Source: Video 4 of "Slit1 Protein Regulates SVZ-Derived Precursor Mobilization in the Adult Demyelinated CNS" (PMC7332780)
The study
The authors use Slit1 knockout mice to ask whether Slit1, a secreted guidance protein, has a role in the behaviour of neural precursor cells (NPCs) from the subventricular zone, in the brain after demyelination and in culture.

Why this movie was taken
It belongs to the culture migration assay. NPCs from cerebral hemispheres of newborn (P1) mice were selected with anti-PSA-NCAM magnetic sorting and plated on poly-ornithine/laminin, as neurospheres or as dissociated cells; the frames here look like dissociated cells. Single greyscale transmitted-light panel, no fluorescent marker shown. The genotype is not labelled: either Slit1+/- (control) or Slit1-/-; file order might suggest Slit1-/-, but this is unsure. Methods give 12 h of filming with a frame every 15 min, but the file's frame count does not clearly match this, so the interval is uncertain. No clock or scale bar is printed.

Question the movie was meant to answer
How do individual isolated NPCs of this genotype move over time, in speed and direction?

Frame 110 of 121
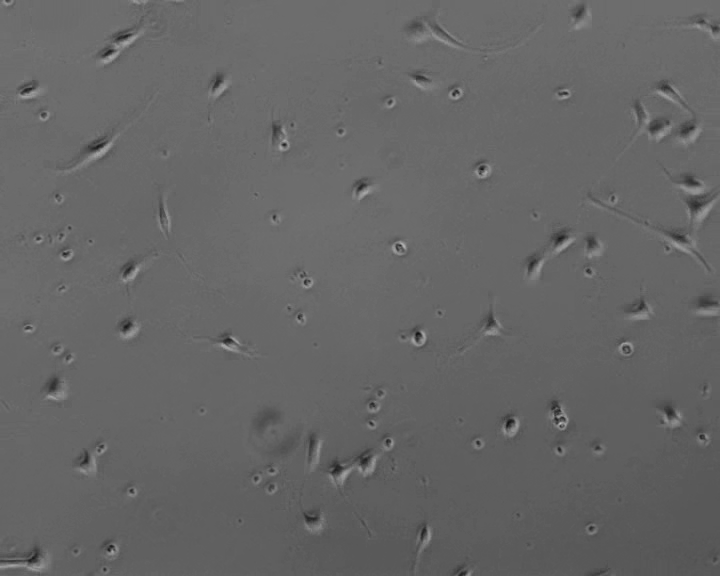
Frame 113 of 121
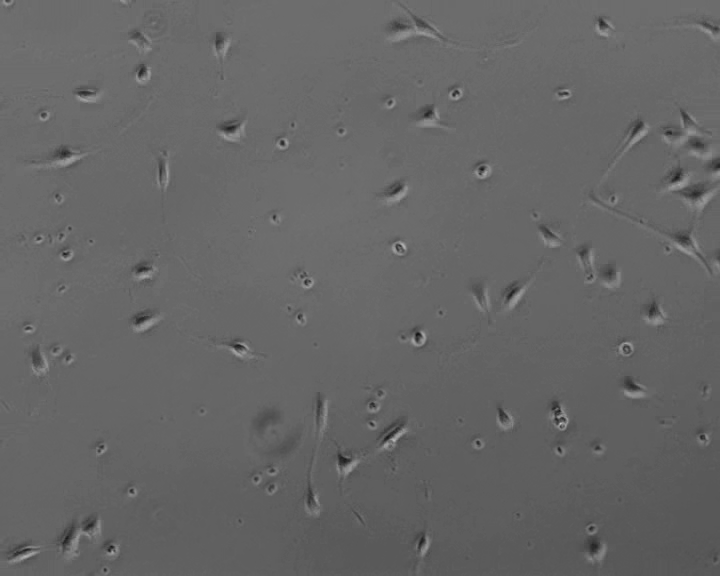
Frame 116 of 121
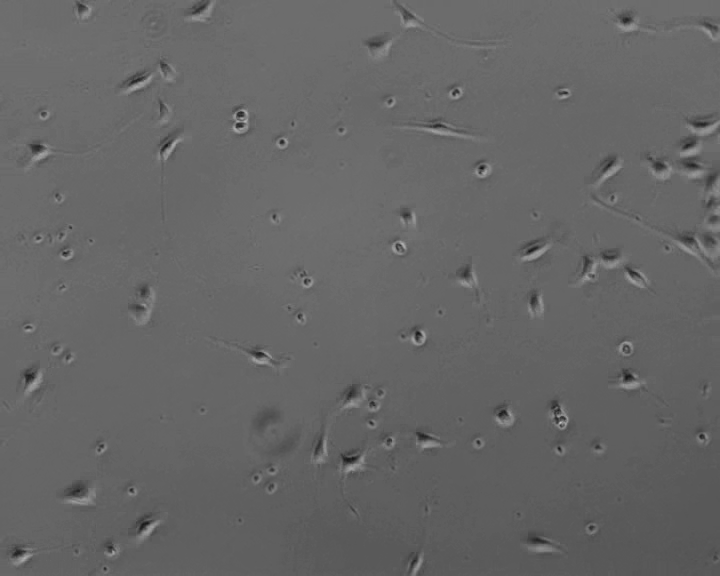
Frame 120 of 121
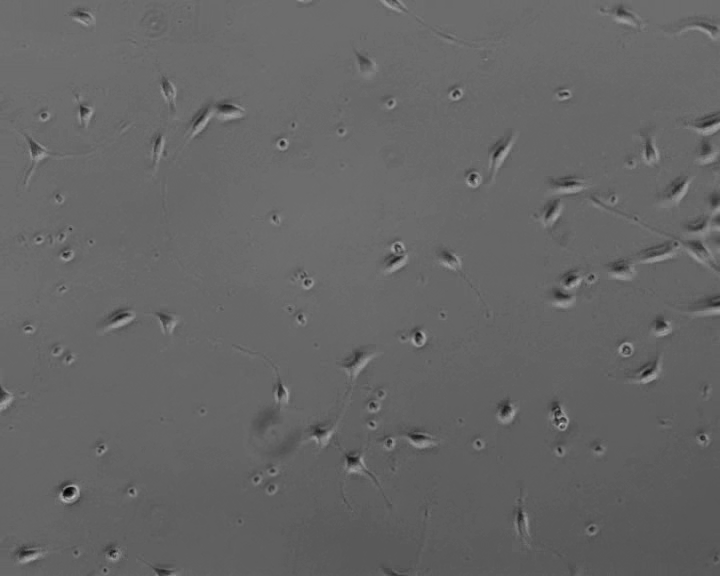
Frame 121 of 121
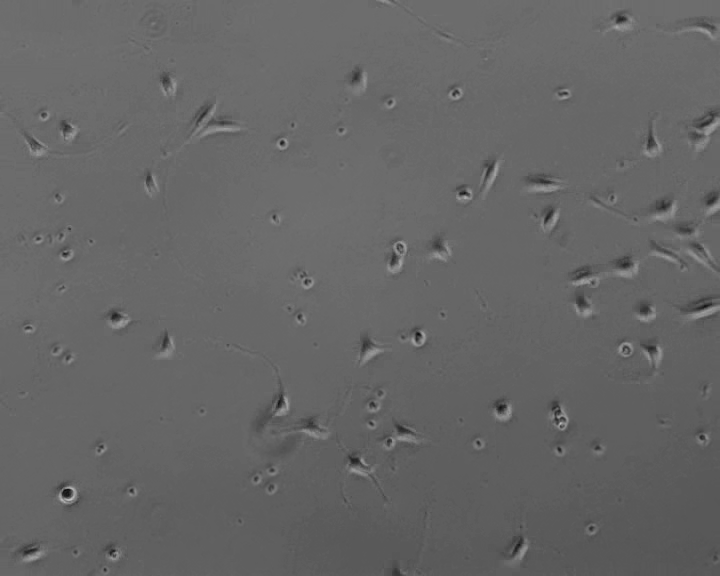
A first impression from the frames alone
A second migrating cell appears to anchor its rear process at the same spot as the large spindle's rear tip, then moves back toward it. Seen: at frame 110 a faint thin process runs from a cell of the upper-right cluster toward the spindle's fixed rear tip. At frames 113-114 a cell above has a long process that converges on that tip, so the two cells form a V with a common apex. By frames 116-117 a cell on that line has its soma much nearer the tip. The notes describe cells gathering at the tip but not two processes sharing one anchor. Inference: the apex may be a discrete high-adhesion site, either deposited matrix or membrane left by a cell, which holds process tips and gives cells a point to return to. Process tips adhering directly to each other is the main alternative. Cell identity between sampled frames is inferred.

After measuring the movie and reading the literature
Brain precursor cell returns along its thin thread
In a dish, one brain precursor cell moved away while a hair-thin thread linked it to the rear tip of a neighbouring long cell, then its body travelled back along the thickened thread, passed close to the tip and kept going; another cell in the same movie went back along its own process with no partner at the tip.

What could not be tested comes first. Nothing here can show what the process tips stick to: there is no membrane, adhesion or matrix label and no labelled genotype. The stricter criterion, that the second process ends within one process width of the spindle tip, was not met: the bright line stops about 8-10 px short and is 4-5 px wide.

The event itself is real, once. After repeated frames were removed (73 of 121 unique), the second cell, B, can be followed in every frame. A third cell, C1, lay between B and the spindle tip, crossed the tip at frames 98-100 and left its rear process on it until about 108. B moved from 62 to about 100 px away (hand-read positions). A faint line joined B to the tip region, stronger than nearly all background strips from frame 103 and stronger than nearly all other directions from the tip or from B (frames 101, 103 and 110 are less clean). It thickened from B's side and the cell body moved along it: 85 px at 113, 36 at 116, 16 at 118. B then passed and was 45 px beyond at 121. The cell at 113 is the cell at 116, but it does not settle at the tip.

Is a shared tip needed for such a return? Probably not. I looked at three other long-process cells in this movie. One cell went down and then back up along its own lasting process with no partner at that end. In another pair, joined by a thin process, one cell came back along it after the two parted. A third long cell showed no return in the frames inspected. So a return along a process was seen in 3 of 4 cases, but return to another cell's resting rear tip in 1 of 4; these were picked by eye. Moving somas were not found near the tip more often than near random points, though that test is weak.

I therefore favour ordinary return along a long process, here one that began as a thread drawn out when touching cells parted. The order of events is seen; the membrane thread, its adhesion and the cause of reversal are inference.

Video 3 shows processes and cells meeting a spindle's rear tip but not the full return; the neurosphere movies are too dense. The paper reports speed and turning only, and Figure 6 shows no such contacts. The nearest opened paper already lists threads that lengthen as linked cells part and cells turning towards such contacts in neural crest. What remains is one example in another cell type.

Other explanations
1. A discrete adhesive site on the dish holding all three processes: about 17%. For: three processes meet there and the tip barely moves after frame 100 while the spindle's soma advances. Against: the tip lay elsewhere before about frame 93; B passes by; the main line ends 8-10 px short; somas within 20, 30 or 40 px of the tip in 20, 35 and 50% of frames is ordinary (52nd-71st percentile of random points, 24th-55th of local points; a check, weak because the detector misses crowded cells); return occurs without a shared tip.

2. Chance overlap of an exploratory leading process with the tip: about 20%. For: crowded field, frequent reversals, B continues past the tip. Against: the line already points at the tip, and almost no other direction matches, several frames before the reversal.

3. Compression or repeated-frame artefact: about 3%. Against: it persists and grows over many unique frames.

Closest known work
Nearest, opened in passages: PMC3367809, a neural crest chain model whose table of published behaviours includes filopodia that lengthen between linked cells as one moves away, contacts broken and re-established, and cells turning towards a filopodial contact. What is left as new is small: the cells are PSA-NCAM-selected precursors on laminin, and the thread leads to a third cell's resting rear tip.

PMC8257581 (opened in passages): cells leave long-lived matrix footprints and tend to return to visited areas. Same: return along a visited path. Differs: micropatterned substrates, no process tips.

PMC13542502 (opened in passages): neuroblasts and oligodendrocyte progenitors of this lineage form dynamic adherens junctions, including between processes. Differs: no stretched thread or return.

Abstracts only: PMC5674152 and PMC11473597 (retraction fibres, migrasomes); PMC6997949 and PMC13298772 (thin intercellular connections).

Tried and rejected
Against the reading: straight-line thread average negative before frame 111; no enrichment of somas near the tip; one-process-width criterion not met; B does not stay; return without a partner at the tip; one long cell with no return. For it: direction control about tip and about B. Stage drift and repeated frames were excluded as causes. Could not be run: membrane, integrin or laminin labels, perturbation, genotype comparison. Frame interval uncertain (73 unique frames at 15 min would be 18 h, not 12 h). Searches for SVZ trailing-process reversal and tethers found no closer match.

